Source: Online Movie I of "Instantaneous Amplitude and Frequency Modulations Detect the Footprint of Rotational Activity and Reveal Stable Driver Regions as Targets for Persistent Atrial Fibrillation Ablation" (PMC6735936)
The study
The authors develop algorithms that use the timing and amplitude of activations in each single signal to look for rotational electrical activity during persistent atrial fibrillation, and test them in sheep hearts, computer simulations, pigs and patients.

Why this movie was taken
It is an ex vivo example used to introduce the method. A Langendorff-perfused heart from a sheep with persistent atrial fibrillation induced by high-rate atrial pacing was stained with the voltage-sensitive dye Di-4-ANEPPS and immobilised with blebbistatin; the epicardium of the left atrial free wall was filmed during spontaneous fibrillation. Colours report the optical electrical signal; whether they show voltage or phase is not stated, and there is no colour key. White + signs probably mark pixels flagged by the single-signal algorithm; whether they accumulate over time is not stated. Black areas are outside the field or masked. Single panel; the printed clock runs from 0 to 4970 ms, about 10 ms per distinct image, and images are repeated in the file. Camera pixels are about 0.43–0.62 mm apart; no scale bar.

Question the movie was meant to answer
How does electrical activity travel across the atrial surface during fibrillation, and where and when do white marks appear relative to it?

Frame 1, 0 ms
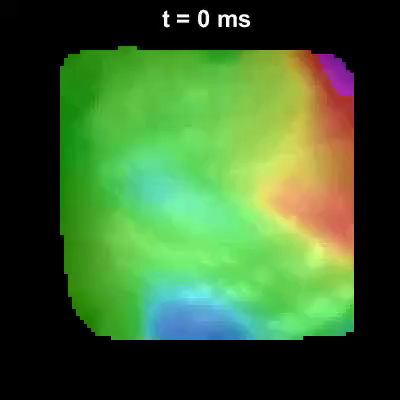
The left atrial free wall is a sheet of myocytes coupled by gap junctions. Each cell fires when sodium current depolarises it, calcium current sustains the plateau, potassium currents repolarise it, and it stays refractory until sodium channels recover. In sinus rhythm one wave crosses the sheet per beat. In this sheep, sustained rapid pacing has produced persistent fibrillation; in such remodelled atria, short refractory periods and slow or uneven conduction are known to let waves break, re-enter and sometimes rotate. Di-4-ANEPPS reports membrane voltage, and blebbistatin stops contraction so motion does not distort it. The experiment asks whether each site's own activation timing and amplitude can reveal nearby rotation.

At the start, the epicardium appears electrically out of step: one lateral margin sits at a very different stage of the cycle from the broad central wall, and a separate patch at an adjacent margin differs again. The steep transition bordering a wedge of the lateral region is probably a wavefront or a recovering wave tail, but without a key or a later frame, I cannot say which, nor its direction. If the display shows phase, as seems likely, the first sample is the least reliable, because phase estimates are distorted at the ends of a recording; this pattern is therefore provisional. No site is flagged yet, and nothing here establishes rotation.

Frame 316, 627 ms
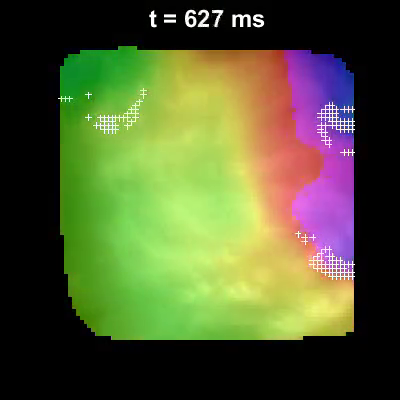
The atrial wall shows re-entry along its lateral margin beside an orderly broad sweep. Central myocytes share a smooth gradient of stages, so most of the wall probably follows repeated broad waves about every 170-180 ms; the jagged edge is the display's phase wrap, not necessarily a wavefront.

At the lateral wall, an oblique line separates tissue at widely different stages, and from 20 ms nearly all stages converge on a singularity at its inner end. Activation passes from the lower wall through central cells, up into the upper lateral strip, along the margin and back to the line about every 170 ms. This sequence repeats for at least two, probably three, turns before the singularity, drifting toward the margin, disappears near 530 ms. Each time, excitation takes about 40-60 ms to pass the line, fitting slow conduction within the circuit. A second singularity farther along that margin turns the same way for over one turn, from about 340 to 570 ms. Phase analysis can make incomplete re-entry look like a rotor [PMC9572396], so the crossing of the line remains inferred.

Flags trace the line by 50 ms, cluster there and at the second pivot, then thin by 518 ms, so they persist but do not simply accumulate. At 627 ms, flags remain without a clear convergence. The arc on the opposite side, flagged since about 280 ms, lies in smoothly graded tissue: perhaps subtle slowing or false positives.

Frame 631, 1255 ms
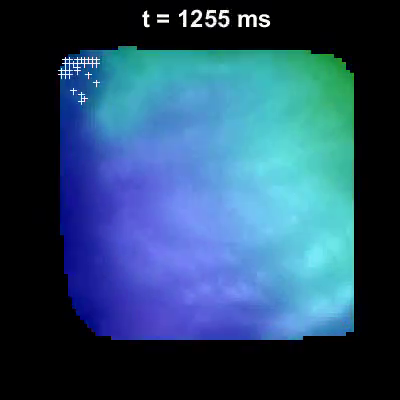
The fibrillating wall becomes more orderly overall, while the site of disorder moves to the opposite corner. The lateral strip falls back into step with the central myocytes, its flags thinning at 737 ms and gone by 936 ms, so slow or blocked conduction there was probably functional (depending on refractoriness) rather than a fixed scar.

The opposite corner fires faster than the centre, about every 140-155 ms against 180-185 ms, so its lead grows from about 0.15 of a cycle at 627 ms to 0.4 by 837 ms. The flagged arc traces the steepening edge. From about 916 ms a probable singularity, a solid mark where nearly all stages meet, enters from the margin and travels inward along that arc; at about 1016-1036 ms a second, opposite one meets it and both vanish. This sweeps about two thirds of a turn, so it is a short-lived pivot at the end of a moving block line rather than sustained rotation. The corner has then gained nearly a whole beat and comes back into step, so one of its impulses probably failed to enter the centre. The arc's flags have gone by 1155 ms, and by 1255 ms the wall is smoothly graded.

I doubted that arc too readily: it was flagged before the mismatch sharpened. The new corner flags at 1255 ms, however, have no visible convergence.

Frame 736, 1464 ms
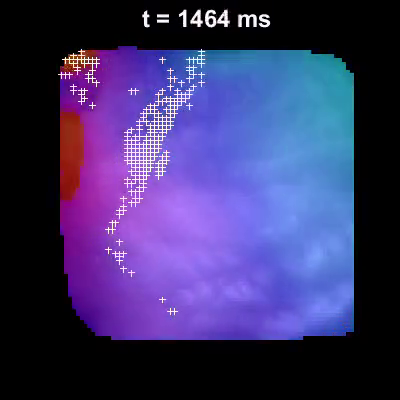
The atrial wall is now driven by a broad wave, resolving the direction left open earlier. Myocytes at the margin beside the flagged corner reach each stage first. The transition leaves that margin near 1295 ms, is well across the wall by 1325 ms and has passed the formerly disordered lateral strip by 1355 ms, roughly 0.6-0.9 m/s if it spreads along the surface; at 1464 ms the margin starts again. The margin already repeats slightly faster than the centre, about 165-170 ms against 185-190 ms. Such organised spread suggests a source beyond this margin or breakthrough from deeper tissue, with no visible rotation here.

A tongue of myocytes beside the corner flags lags its neighbours at 1255-1295 ms, so those flags did border a delay. At 1464 ms the corner and mid-margin lead as separate patches, perhaps two entry sites.

A new flagged band appears by 1355 ms and extends by 1394 ms into later-activating tissue, as if each site is judged after its own activation. It crosses smoothly graded tissue, so it may mark subtle timing or amplitude irregularity, or be a false positive.

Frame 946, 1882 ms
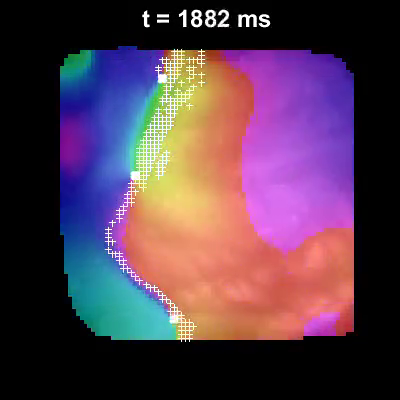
The margin strip now fires faster than the rest of the atrial wall, and conduction between them becomes patchy. Its myocytes repeat about every 140-150 ms, against about 185-190 ms centrally. Their modest lead steepens into an abrupt step by 1813 ms, which spans the wall by 1882 ms. Central cells probably are still refractory when some margin impulses arrive, so waves slow and then block intermittently. This resembles fibrillatory conduction, known in sheep atria to arise where tissue cannot follow a faster source 1:1 [PMC3465829], though I cannot locate that source.

I was wrong to suspect false positives: the band flagged from 1355 ms foreshadowed this boundary, and by 1882 ms flags trace almost its whole length. Probable singularities, where the stage sequence across the line changes, appear from about 1803 ms. Two opposite ones bound the upper segment, and between them stages stay compressed but continuous: central cells just beyond activate at about 1840-1860 ms, ahead of the rest of the centre, so a strip impulse is probably creeping through there. Each pair member sweeps about half a turn by 1882 ms. Singularities are often found along block lines without a rotor [PMC8494009], so they do not prove rotation.

The corner's flags expand, then vanish by 1882 ms although its cells remain out of step.

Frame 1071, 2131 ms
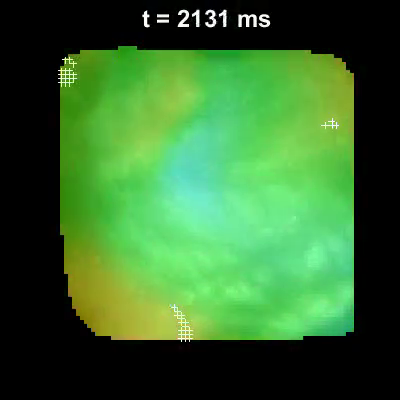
The margin strip and central wall come back into step, and the long line of conduction block dissolves. The margin still cycles somewhat faster (roughly 150-160 ms over much of its length, against 170-180 ms centrally), so it has probably gained almost one whole beat on the centre: one margin impulse apparently failed to cross, and the next cycle then aligned.

The paired singularities bounding the upper block line persist until about 1970-1980 ms and are gone by 1992 ms. Excitation spreads through the centre, activates the strip around both ends of the line at about 1910-1935 ms, and reaches the segment between them again by about 1955 ms. With the half turn before 1882 ms, each pivot has swept almost exactly one turn, a brief figure-of-eight pattern that does not continue. The strip's own rhythm would give the same sequence, so true re-entry remains unproven.

The order also changes. A central patch just beyond the old line now leads from about 1992 ms, with surrounding myocytes following. Nearby central cells were already early while the impulse was creeping through, which favours delayed exit through slow tissue, though breakthrough from deeper layers remains possible.

Flags outlast the singularities, tracing the line until 2092 ms, then clearing mostly by 2131 ms. The returning corner flags and a small far-side cluster lie in smoothly graded tissue.

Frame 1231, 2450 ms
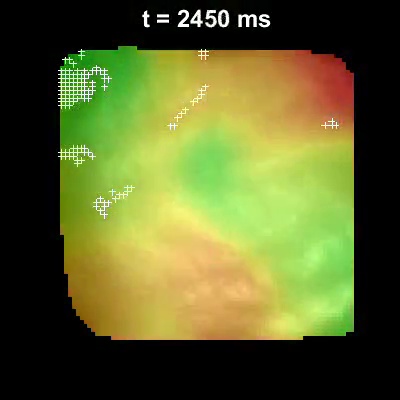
The atrial wall now holds an organised rhythm started each cycle by several early sites rather than a circling wave, but not at one rate: the corner and margin repeat about every 155-165 ms, the centre about every 175 ms. The central patch leads its neighbours over two consecutive cycles. That repetition favours breakthrough from deeper layers over a one-off delayed exit, although re-entry within the wall's thickness could look the same.

Far-side tissue below the small flagged cluster shares this early lead at 2241 ms, but much less by 2400 ms. Myocytes at the flagged corner move the other way: lagging the centre by about 0.16 of a cycle at 2131 ms, they lead by about 0.09 at 2450 ms, as their shorter cycle predicts. By 2450 ms the late tissue lies between and beyond these early sites.

No stages converge at any moment in this interval. The corner flags expand from 2291 ms as its timing shifts, and an oblique band appears where the central patch's border was steep at 2131 ms. Both suggest irregular timing or residual slow conduction, not visible rotation.

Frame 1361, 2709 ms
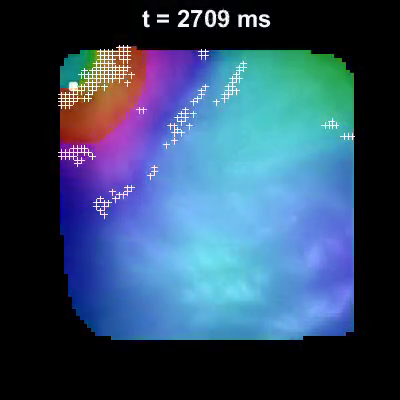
The margin corner is becoming the fastest-firing part of the wall and pulling ahead of the rest. Its myocytes return to a similar stage about every 145-150 ms, against 170-185 ms centrally and below. Their modest lead at 2450 ms grows to about 0.4 of a cycle by 2669 ms, and steepens into concentric bands around the corner by 2709 ms. The far-side tissue still leads its surroundings at 2580 ms. The central patch, however, fades after about 2510 ms, so its breakthrough lasted only a few cycles.

From 2669 ms, flags multiply along an oblique band where fast and slow cells meet while the gradient is still smooth; by analogy with the earlier line, conduction there may be close to failing.

By 2709 ms, cells at the corner's tip have advanced more than half a cycle in 40 ms, jumping ahead of their neighbours. Flags clear inside this patch but persist along its edge, where a probable singularity appears. This fits a premature impulse meeting refractory tissue, or an edge-of-field phase error; one moment cannot show rotation.

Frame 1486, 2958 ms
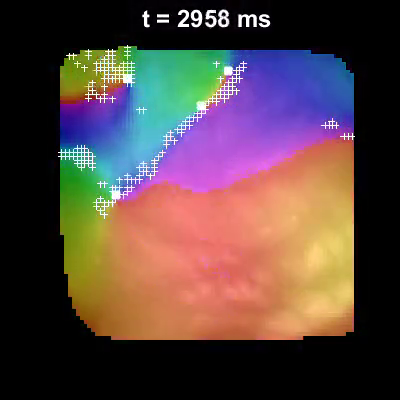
Conduction between the fast margin and the central atrial wall has failed again, as the earlier smooth gradient suggested. Strip myocytes cycle about every 110-135 ms, against about 180 ms centrally, so their lead grows until central cells are probably still refractory when impulses arrive. The transition is compressed by 2878 ms and abrupt by 2918 ms; by 2958 ms flags line it almost continuously and three probable singularities sit along it. The stage order beyond now runs from far-side and lower tissue toward the line, so central myocytes are probably driven from there.

The corner's tip stays out of step for over one cycle, making an edge error less likely, but it recurs at nearer 140-160 ms, so the adjacent strip, not the tip, now fires fastest. A pair of singularities on the tip's border from about 2739 ms is gone by about 2820 ms. By 2859 ms another enters between tip and strip from the edge of the field and moves inward. The transition crosses the tip's lower side near 2820-2830 ms, the myocytes beneath near 2845 ms and the strip by 2865 ms, then returns to the lower side at about 2945-2958 ms. This is the best candidate yet for a full re-entrant turn in this corner, though its pivot was in view for only the later part.

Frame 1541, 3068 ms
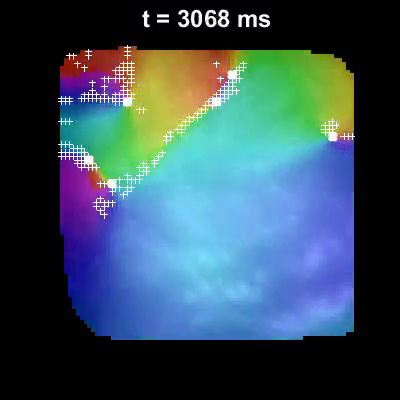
Re-entry in the margin corner is now directly supported. Over about 110 ms the abrupt transition travels around the corner singularity: below the tip, through the myocytes beneath it, up the strip beyond, and back into the tip by 3068 ms, just short of closure. With the order from 2829 to 2958 ms, this suggests successive turns in the same direction, each lasting about 130 ms, matching the strip's cycle. I doubted that too cautiously, though intramural activity could still contribute. The singularity drifts inward and the surrounding flags shift with it, so the pivot is persistent but not fixed.

Block is no longer uniform. Along the lower line, central cells lead and the strip follows almost continuously, so impulses may be crossing back into the strip. The upper line stays abrupt, its two singularities drawing closer.

New singularities appear within already flagged clusters, on the far side by 3008 ms and mid-margin by 3028 ms. Flags preceded both, but neither singularity shows a completed turn.

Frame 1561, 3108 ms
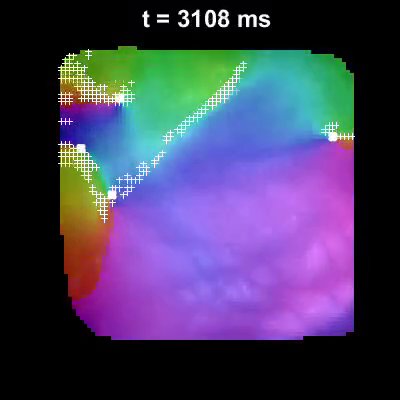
The corner re-entry closes another turn, while conduction block along the upper line gives way. The transition passes through the corner's tip and reaches its lower edge by 3108 ms, as at 2829 and 2958 ms, so the circuit persists at roughly 130-150 ms per turn, around a pivot that barely moves. Flags fill the tip only after its myocytes activate, which again suggests that each site is judged after its own beat.

The upper line's two singularities vanish by 3078 ms, probably by mutual annihilation. Central cells now lead the strip by a smaller, smoother step, so the persisting flags there mark residual slowing.

Beneath the corner, stages run compressed but continuously between a pair of singularities. An impulse from the corner region is probably creeping through there: myocytes just beyond activate next and excite tissue down the margin. The pair separates as flags multiply between them, so block is probably lengthening. The far-side singularity stays put, without a completed turn.

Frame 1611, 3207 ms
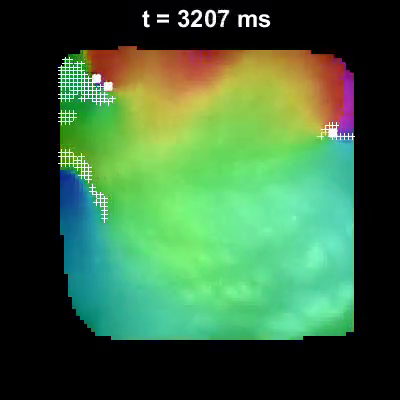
The atrial wall now sends one broad wave up from the lower wall into the margin strip, curling around a singularity at each end. On the far side, the front swings from below the singularity, past its central side and above it, a little over half a turn in about 90 ms; with the sweep since it appeared at 3008 ms, about one turn is now complete, so the pivot I called unproven is supported. Its mirror image at the end of the block beneath the corner turns the opposite way: the upper of that pair is gone by 3127 ms, while the remaining one slides back along the block and disappears by 3207 ms. Cells around it have activated in sequence from about 2957 to 3149 ms, one turn of some 190 ms, but with a delay of over 50 ms where it passes the block. This briefly resembles figure-of-eight re-entry, with the crossing of the block inferred.

The corner circuit appears to break down. At about 3137-3157 ms its tip skips nearly half a cycle and fires almost together with the myocytes beneath, leaving a close singularity pair without net rotation; premature excitation or a phase error could explain the skip.

The long line's flags persist while the wave crosses it almost smoothly, clearing only by 3207 ms, consistent with recovered conduction.

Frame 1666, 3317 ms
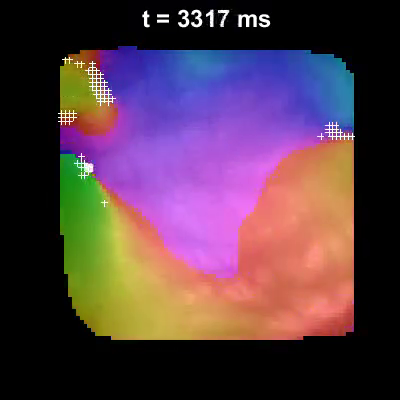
The fibrillating wall shifts from circling fronts toward waves spreading from three early regions: the corner, the margin below it and the far side. On the far side, the rotating transition slips past the outer edge of the singularity at about 3240-3270 ms and re-emerges below it by 3297 ms, closing a full turn of about 180 ms since 3117 ms. The singularity then disappears near the field edge, leaving a steep, flagged step, so re-entry probably ended or moved out of view.

The corner's unstable singularity pair is gone by 3277 ms. Its myocytes then fire ahead of their neighbours, and a rounded front spreads beneath them by 3317 ms. This supports loss of the corner circuit, leaving breakthrough or hidden re-entry as possible sources. Flags shrink mainly to the patch's border after it activates.

From 3277 ms, the lower margin sends a wave inward and down the wall, while tissue just above lags across the earlier block. A singularity forms at 3317 ms in this previously flagged zone, but no turn is yet visible.

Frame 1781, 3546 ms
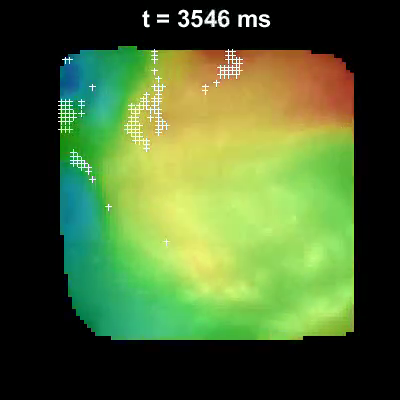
The atrial wall falls back into broad, repeated activation without sustained rotation. The singularity below the corner vanishes by 3347 ms without a turn. The far-side singularity reappears by 3337 ms, so my view that its re-entry had already ended was premature. It is gone by 3396 ms and absent when the next front passes, so that circuit has probably ended in view. Tissue above still lags, but less abruptly, and its flags clear by 3546 ms.

At 3466 ms the corner and lower margin start separately, their fronts merging by 3506 ms. With a wave from the lower far side, they close in on a late wedge of central and upper myocytes, probably by collision.

The corner and strip repeat about every 135-150 ms, against about 175-180 ms centrally and on the lower margin, so their lead is growing again. The corner's inner border flags largely clear after it fires. Flags appearing by 3396 ms in smooth tissue farther inward later border a steeper gradient, perhaps foreshadowing another block.

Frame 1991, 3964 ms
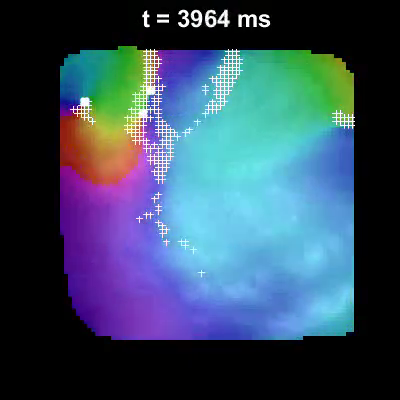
The margin corner and strip take over again as the fastest tissue, and re-entry resumes in the corner. Their myocytes repeat about every 140 ms, against roughly 175 ms centrally, so their lead grows until the strip is more than half a cycle out of step by 3964 ms. Impulses are probably meeting refractory central cells, slowing and beginning to fail. Flags spread along this border while the gradient is still smooth, well before two probable singularities appear within them at about 3954 ms, which supports the foreshadowing I suspected.

A corner singularity appears by 3695 ms at the edge of a cluster already flagged, and stays within a few millimetres. The front passes from the outer margin into the tip at about 3705-3730 ms, reaches the strip by 3770, the myocytes beneath by 3785 and the margin again by 3827 ms; a second turn follows by about 3990 ms. By 3964 ms it has swept about 1.8 turns, so one is complete, in the reverse direction to the earlier circuit: this is probably a new one.

The upper inner band also gains flags, but its tissue remains smoothly graded.

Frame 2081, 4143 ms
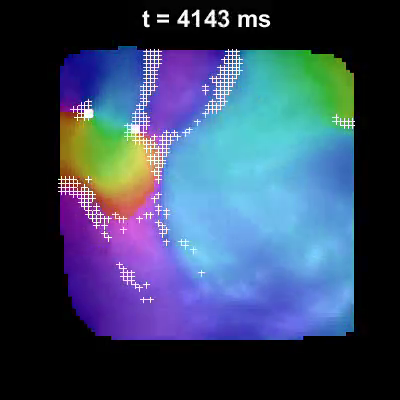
The corner re-entry continues for another full turn. The activation front enters the tip from the outer margin at about 3994 ms, crosses to the strip by 4054, descends into the myocytes beneath by 4084-4114, and is back at the tip's outer edge by 4143 ms. One turn takes about 150 ms, around a singularity that barely drifts.

The border pair separates: the upper singularity moves toward the field edge and is gone by 4024 ms, while the lower persists. Around it the front turns the opposite way, down from the strip and then toward the upper inner wall, sweeping about one turn. The two circuits seem to share the path between their singularities, resembling figure-of-eight re-entry, though return across the flagged line into the strip is inferred.

The lower and central wall still repeats every 170-180 ms, so the faster patch's lead grows and its border steepens. New flags from 4024 ms trace its lower edge, perhaps foreshadowing block there.

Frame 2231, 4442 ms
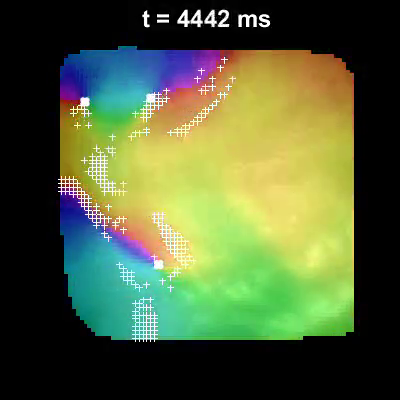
The corner now sustains figure-of-eight re-entry, completing the loop I had only inferred. Both mirror-image singularities persist for two more turns of about 150 ms. At 4293 ms excitation climbs outside each one. The two limbs meet in the tissue between them by 4343 ms and descend together by 4392 ms, and at 4442 ms the climb has begun again.

The centre still cycles at about 190 ms, so myocytes beneath the corner gain nearly a whole beat and realign with it from 4293 ms. The block between them unzips: at 4173 ms a pair of opposite singularities appears in the middle of the line and parts. One runs up the flagged inner band, sweeping about one turn before it vanishes near the upper edge by about 4380 ms; the other runs down toward the lower wall by 4243 ms. Behind them the patch realigns, and its flags clear by 4343 ms. One impulse probably failed to cross.

Conduction instead fails along the patch's lower edge, where flags had foreshadowed it. Around the singularity now at this line's inner end, the front passes through the lower margin, lower wall and centre, returning to the line by 4442 ms. This suggests a turn, but the corner also excites the patch, so re-entry there is unproven.

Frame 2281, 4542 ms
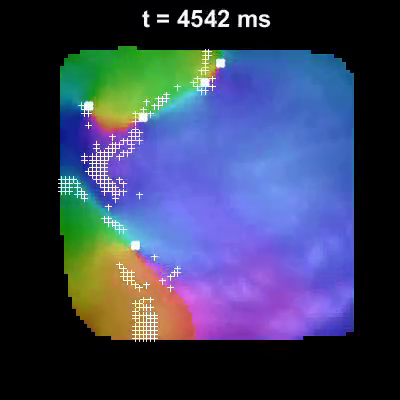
The corner's figure-of-eight continues: its two limbs, still separate at 4492 ms, merge by 4512 ms, about 150-170 ms after their last merger. The joint front descends between the singularities and is compressed by 4542 ms as it nears a flagged band. Those flags had thickened by 4462 ms in smooth tissue, anticipating the slowing. The inner singularity drifts toward the band while the outer one barely moves, so only the outer pivot is well anchored.

Conduction across the outer lower line recovers. An extra pair of probable singularities appears by 4462 ms and is gone by 4512 ms, leaving a steep but continuous gradient and fewer flags. Excitation probably crosses from the patch, descends the lower margin, then enters the lower wall. That supplies the return path for re-entry, but the corner could drive the same sequence.

At the strip's far end, two new probable singularities appear by 4522 ms beside earlier flags. They suggest further local block; neither shows a turn.

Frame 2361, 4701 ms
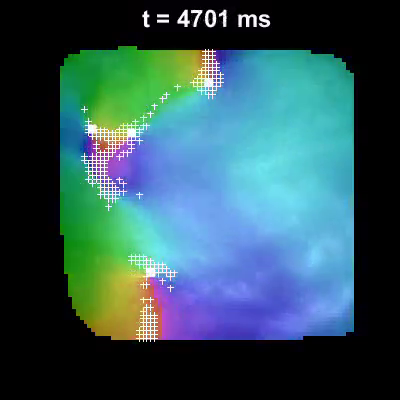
The corner's figure-of-eight completes another turn of about 150 ms, but through a narrower neck. Its joint front crosses the flagged band by 4572 ms, climbs around both sides by 4622 ms, and re-merges by about 4671 ms before descending again at 4701 ms. The two singularities approach within roughly 2-3 mm at 4622 ms, then separate without annihilating. Both pivots shift, so I was wrong to call the outer one well anchored.

Beyond the band, cells fire at 4572 ms, before the lower-wall wave sweeps the centre by 4592 ms. The corner therefore probably pre-excites the patch, weakening the case for independent re-entry around the lower singularity. The lower line's outer end blocks briefly: a singularity pair present from 4622 ms is gone by 4701 ms, after excitation has entered and descended the lower margin.

At the strip's far end, one singularity re-forms by 4651 ms among thickening flags. By 4701 ms a compressed front is leaving the strip there, probably slowed; no turn is complete.

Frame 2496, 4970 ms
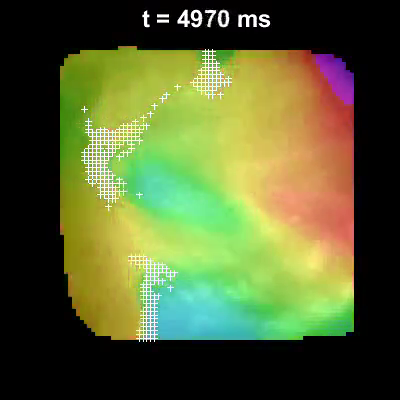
The corner's figure-of-eight completes another turn of roughly 140-150 ms, and its output now visibly drives the centre. The descending front emerges beyond the flagged band at 4741 ms and again at 4880 ms. By 4920 ms it spreads as a broad front into central tissue that has not yet fired, while a second wave starts in the lower wall. The outer pivot is unstable, splitting into closely spaced marks and re-forming lower along the band.

Across the lower line, the margin cycles in about 140-165 ms against 175-180 ms in the lower wall. The pivot at this line's inner end, followed since about 4300 ms, has been circled about three times at roughly 175 ms per turn, through the lower margin, lower wall, centre and patch, though the corner's output could drive that sequence. By 4841 ms the margin has gained nearly a beat, the singularity vanishes and the margin follows the wall, so one impulse probably failed to cross. The singularity at the strip's far end reaches the field edge and disappears without a completed turn.

At 4970 ms no singularities remain, though flags persist around the former pivots. The late neck suddenly matches its neighbours, so re-entry may have ended, but phase estimates can fail at a recording's end.

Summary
Coupled atrial myocytes excite one another and then stay refractory, so waves spread only into recovered tissue. Where neighbouring regions fire at different rates, impulses arrive too early, slow, and block; fronts can then turn around the ends of the block. This fibrillating wall alternated between these states. The centre repeated about every 170-190 ms throughout. Re-entry circled the lateral margin two to three times by about 500 ms (about 170 ms per turn). The opposite corner then gained nearly a beat on the centre, realigning by about 1136 ms. Broad waves followed from about 1255 ms. A faster margin blocked against the centre by 1882 ms, with one brief figure-of-eight turn, and realigned by 2131 ms. Block returned by 2918 ms, with corner re-entry (about 130 ms per turn, roughly 2820-3137 ms) and far-side rotation (about 180 ms, roughly 3008-3290 ms). Broad activation resumed by 3546 ms. New corner re-entry began by 3695 ms, turned about seven times at 150 ms, became a figure-of-eight, and excited the centre by 4920 ms.

The first and last maps match closely despite different flags. This probably reflects a phase calculation that joins the recording's ends, so I discount my readings of both: initial disorder at 0 ms and termination at 4970 ms.

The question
The movie answers this partly. Activity crosses the wall as changing broad waves, early spreading sites, colliding fronts, block lines and drifting rotations. Rotation is best supported at about 60-500, 2820-3110, 3008-3296 and 3695-4940 ms. Phase maps can make incomplete re-entry look like a rotor [PMC9572396] and place singularities along block lines [PMC8494009], so crossings of block lines remain inferred.

White + flags gather around pivots and block lines. About 40% of flagged sites lie within some 2 mm of an abrupt boundary at that moment, against 5% of unflagged sites; 12% lie that close to a marked singularity, against 1%. Flags switch on and off mostly at one stage of each site's own cycle, last about 260 ms (median), and outlast the singularities, so they do not simply accumulate. They also mark tissue without visible rotation (2131 ms). They therefore seem to report irregular timing or amplitude near rotation, block and slowing, rather than rotation alone. Solid marks are probably phase singularities; a companion movie of this recording shows such marks without flags. The missing key and a surface-only view leave the flags' accuracy unmeasured.

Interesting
1. Flags preceded block (1355 before 1813 ms; 2669 before 2918; 3616 before 3954). Of newly flagged sites in smooth tissue, about 80% lay within some 2 mm of an abrupt boundary within the next 500 ms, against 25-36% when flags were shifted in time. Beat-to-beat instability, perhaps alternans, may prepare tissue for failure. Fairly sure for this recording, which holds few independent episodes; the cause is a guess. Test across many recordings, with action-potential duration and conduction maps.

2. One corner repeatedly became fast and hosted re-entry, yet its two circuits turned in opposite directions. Local refractoriness, fibrosis or fibre architecture may favour re-entry without fixing its direction. The companion movie counts seven partial depolarisations at a site near the corner's drifting inner pivot (4000-4733 ms), which may explain amplitude changes there. Sure of the recurrence and reversal; the cause is a guess. Test with longer recordings, simultaneous endocardial mapping, registered histology and local ablation.

3. Fast and slow regions realigned after slipping by nearly one beat (about 1036, 1980, 4293 and 4841 ms), like intermittent Wenckebach-type block. At the first two, and as the 4293 ms line opened, singularities moved along the block line and disappeared as it dissolved. This could let block dissolve without any tissue change. Fairly sure of the slips; the mechanism is inferred. Test by counting activations on both sides in the raw voltage signals, then pacing across the boundary at controlled rates.

